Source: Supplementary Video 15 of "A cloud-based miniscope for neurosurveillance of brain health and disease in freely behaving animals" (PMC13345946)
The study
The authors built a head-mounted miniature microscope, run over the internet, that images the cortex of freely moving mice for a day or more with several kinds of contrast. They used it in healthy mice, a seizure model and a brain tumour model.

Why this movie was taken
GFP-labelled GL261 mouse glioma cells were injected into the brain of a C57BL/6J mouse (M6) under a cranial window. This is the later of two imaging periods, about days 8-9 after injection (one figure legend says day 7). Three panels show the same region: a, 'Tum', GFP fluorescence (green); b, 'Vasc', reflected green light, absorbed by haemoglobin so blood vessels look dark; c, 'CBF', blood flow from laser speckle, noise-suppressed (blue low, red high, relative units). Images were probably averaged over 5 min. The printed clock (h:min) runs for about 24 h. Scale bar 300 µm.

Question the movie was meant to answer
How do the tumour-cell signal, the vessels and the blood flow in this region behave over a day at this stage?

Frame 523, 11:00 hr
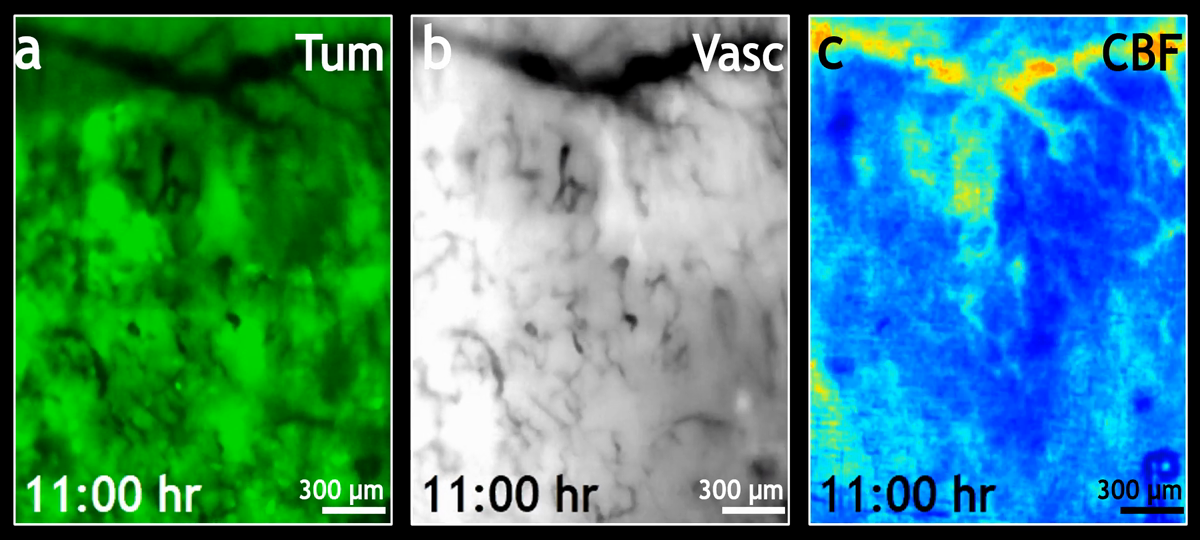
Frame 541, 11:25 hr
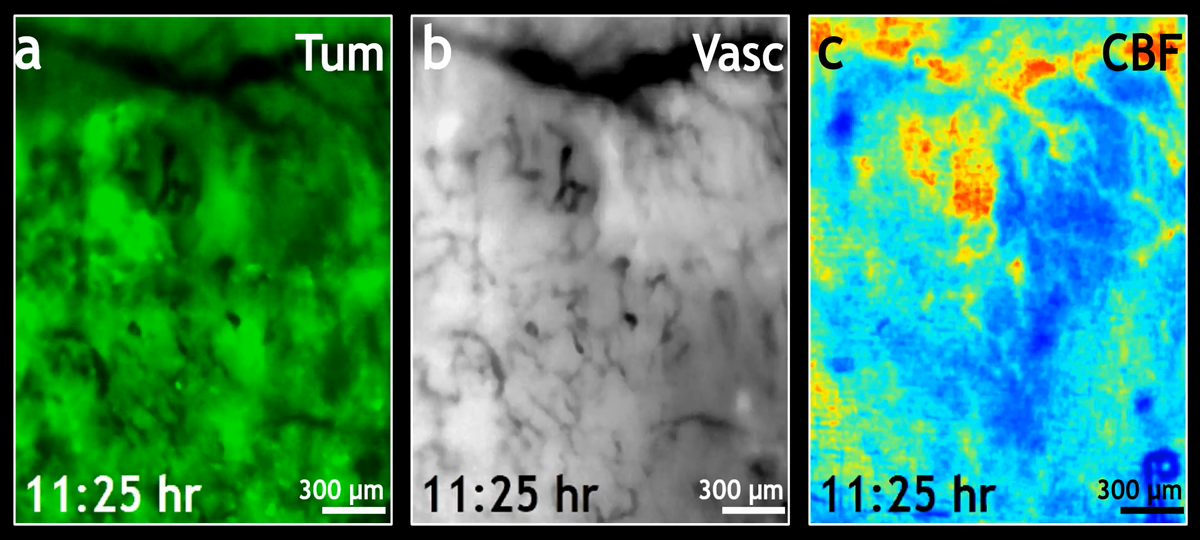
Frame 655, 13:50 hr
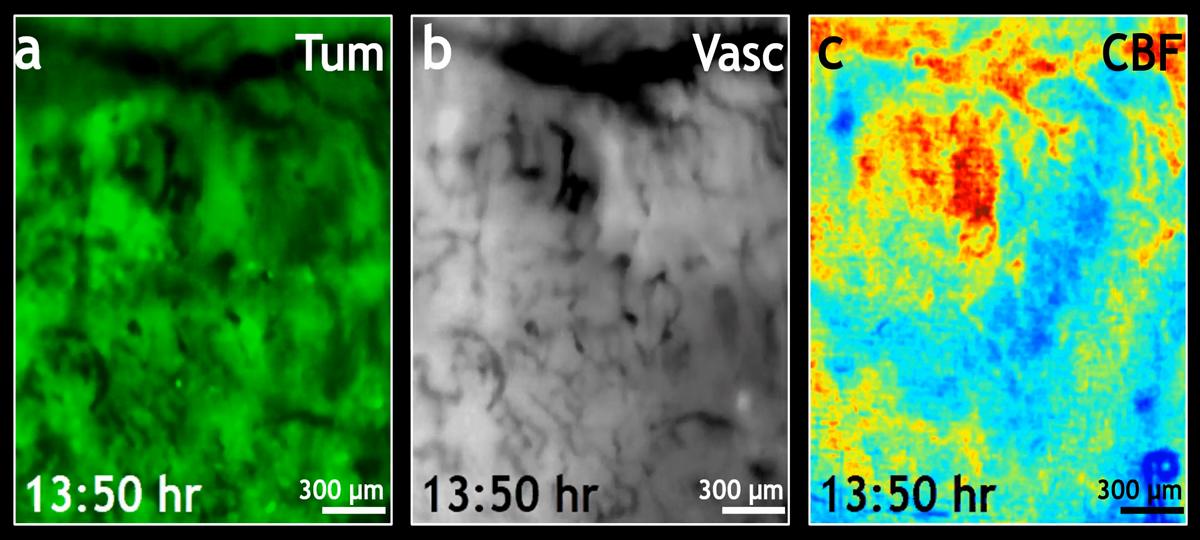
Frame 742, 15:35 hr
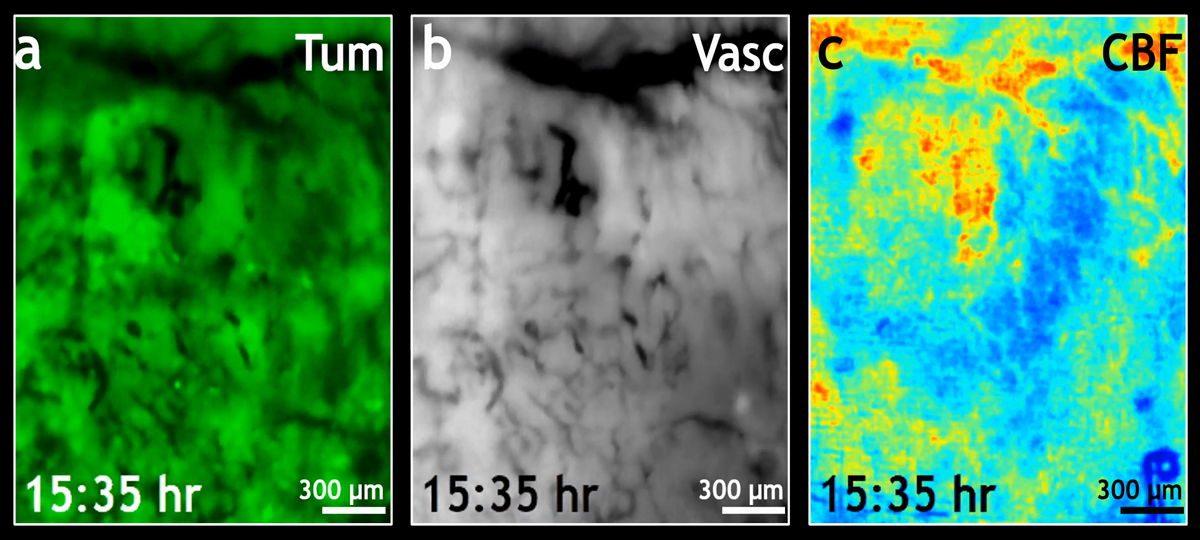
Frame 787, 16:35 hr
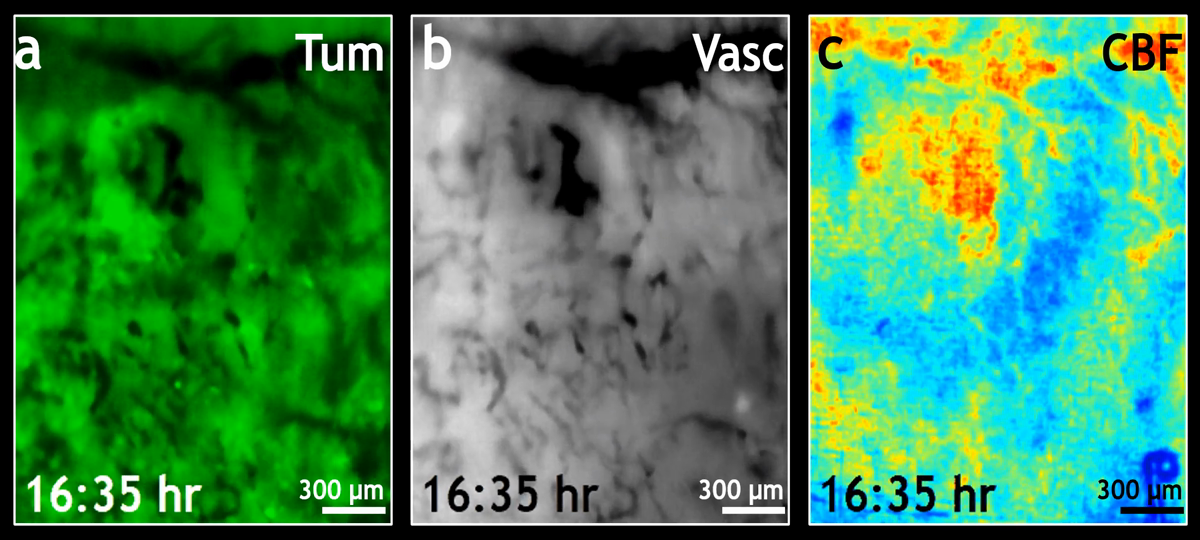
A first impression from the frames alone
Vessel size ratchets: surges swell it quickly, but low flow no longer returns it to its starting size. Frames and notes: the 10:30 surge expands the dark area and most reverses, but 11:00 stays above earlier lows. The long high state (about 11:40-17:35) enlarges it further. At the 15:40, 17:45, 21:10 and 23:50 lows it narrows and its gap reopens, yet it stays far larger than at 00:00-09:00. Fast reversible change thus rides on slow, history-dependent enlargement. Inference: repeated or sustained high flow could stretch a vessel with weak mural support or hold open a recruited path; shear-driven remodelling and local loss of tone are alternatives. Enlargement starts before the long high state, so high flow may be consequence as well as cause.

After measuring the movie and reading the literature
Glioma vessel swells over hours, only partly shrinks
In one vessel of one mouse brain tumour, the dark vessel area grew about ten-fold over roughly eight hours; it still pulsed with each rise and fall in blood flow, but its baseline did not step up with each surge as a ratchet would, and later it fell back a little.

The mechanism cannot be tested here: depth, wall state and driven flow were not measured, and there is one vessel in one late-phase movie of one mouse. What is seen is clear. A small vessel becomes a thick, kinked dark channel. After 17.5 h, 38 of 38 low-flow images show more dark area than any matched image before 9.3 h, and so do 25 of 25 at mid and 13 of 13 at high flow. Low-flow area rises from about 170-360 px to 2,350 px at 17 h, then falls 20-30%. Thresholds, optical density and the GFP panel agree.

The change is concentrated there but not exclusive. No other tile gains nearly as much, yet some vessels darken and others fade in the same hours. In healthy cortex, 14 vessel tiles stay within 0.83-1.18-fold at matched flow; the same tumour region days earlier shows smaller changes in both directions.

Two processes overlap. The fast one follows flow at zero lag (r = 0.86), before and after enlargement, although its fractional size falls about four-fold. The paper reports that late-phase flow follows activity, so this is probably ordinary blood-volume change; five-minute averaging prevents any ordering of cause and effect.

The slow one is not a ratchet that clicks at each surge. Over 15 flow excursions, residual step was unrelated to exposure (rho 0.12, p = 0.67), and the five steps between 3.4 and 11.0 h were all negative. Growth was visible by 09:40 at low flow, before the 10:30 surge. Against this, the largest step, +1285 px, came in the single long high-flow state, and a leaky integrator of flow beats a plain sigmoid in time. A clock-only rise with later decline fits best, but with more parameters and autocorrelated errors. Hours of high flow may therefore contribute.

A tissue shift remains partly open. Tissue beside the vessel moves 10-20 um from about 08:40, but the estimate toggles. At the same shift and low flow, area is 507 px before 11.2 h and 2,092 px after 15.5 h, so in-plane movement does not explain the growth. A rise towards the surface could.

I favour a perfused, weakly supported tumour vessel that dilated and merged with neighbours (about 60%). A late high-flow column lies on it, and other tumour vessels lack laminin. Fig. 6e shows the vessel without comment; the plots average the field. Mother vessels forming within hours are known, as is glioma vessel dilation over weeks. What is new is one continuous, partly reversing record.

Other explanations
1. Flow-driven change (about 20% as main driver). For: +1285 px of a roughly 1,700 px rise falls in one long high-flow state and the baseline falls afterwards; a leaky integrator fits better than a plain sigmoid in time (RMSE 162 v 174). Against: no dose-response over 15 excursions and 5 of 5 steps between 3.4 and 11.0 h negative; growth begins at low flow; a clock-only rise with later decline fits best (RMSE 141) and a pure ratchet worst (188). Model errors are autocorrelated (AR1 0.35-0.59), so AIC from a check overstates the differences, and the best model also has the most parameters. A threshold of hours of high flow is not excluded.
2. Tissue shift or focus exposing a deeper vessel (about 15%). For: tissue beside the vessel jumps up by 2-4 px (10-20 um) from about 08:40, before onset, and upper-field sharpness rises. Against: the shift toggles image to image; at the same shift and low flow, area is 507 px at 9-11.2 h (n = 6) but 2092 after 15.5 h (n = 16). The left side had a similar shift at 0-3 h with a small vessel. In-plane shift does not explain the growth; depth is untested.
3. Haemorrhage or blood pool (about 4%). For: black, irregular. Against: reversible narrowing, zero-lag swings, flow signal.
4. Illumination or display (about 1%). Against: local normalisation, thresholds, controls. Black clipping from about 11 h limits darkness, not area.

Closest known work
Nearest: PMC3484269 (opened, passages). Mother vessels are greatly enlarged, pericyte-poor, blood-engorged sinusoids that begin forming from venules and capillaries within hours of tumour-cell or VEGF injection, by basement-membrane loss and pressure-driven expansion. Same: hours-scale enlargement in a tumour setting. Left as new: a continuous record of one glioma vessel in an awake mouse, with flow-linked swings and partial relaxation.
PMC5709745 (opened, passages): intravital glioma imaging, average threefold larger diameter at 5 weeks. Same: glioma vessel dilation. Differs: weeks, not hours.
PMC6327063 (opened, passages): miniscope imaging of vessels and flow over a brain tumour's life cycle. Differs: daily changes.
PMC2409813 (title and opening only): glioma blood-volume reactivity to hypoxia by MRI.

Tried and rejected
Ratchet per surge: not supported (15 excursions; model fit). Global brightness or contrast drift: not supported. In-plane tissue shift as the cause of growth: not supported. My earlier reading of the shift as one clean 10 um step was wrong: at 5-min resolution it toggles, so part may be registration error. Whole-field focus: lower-field sharpness ends near or below its start, though upper-field sharpness rises. Stagnant bleed: disfavoured. Conduit raising regional low-flow perfusion: no change.

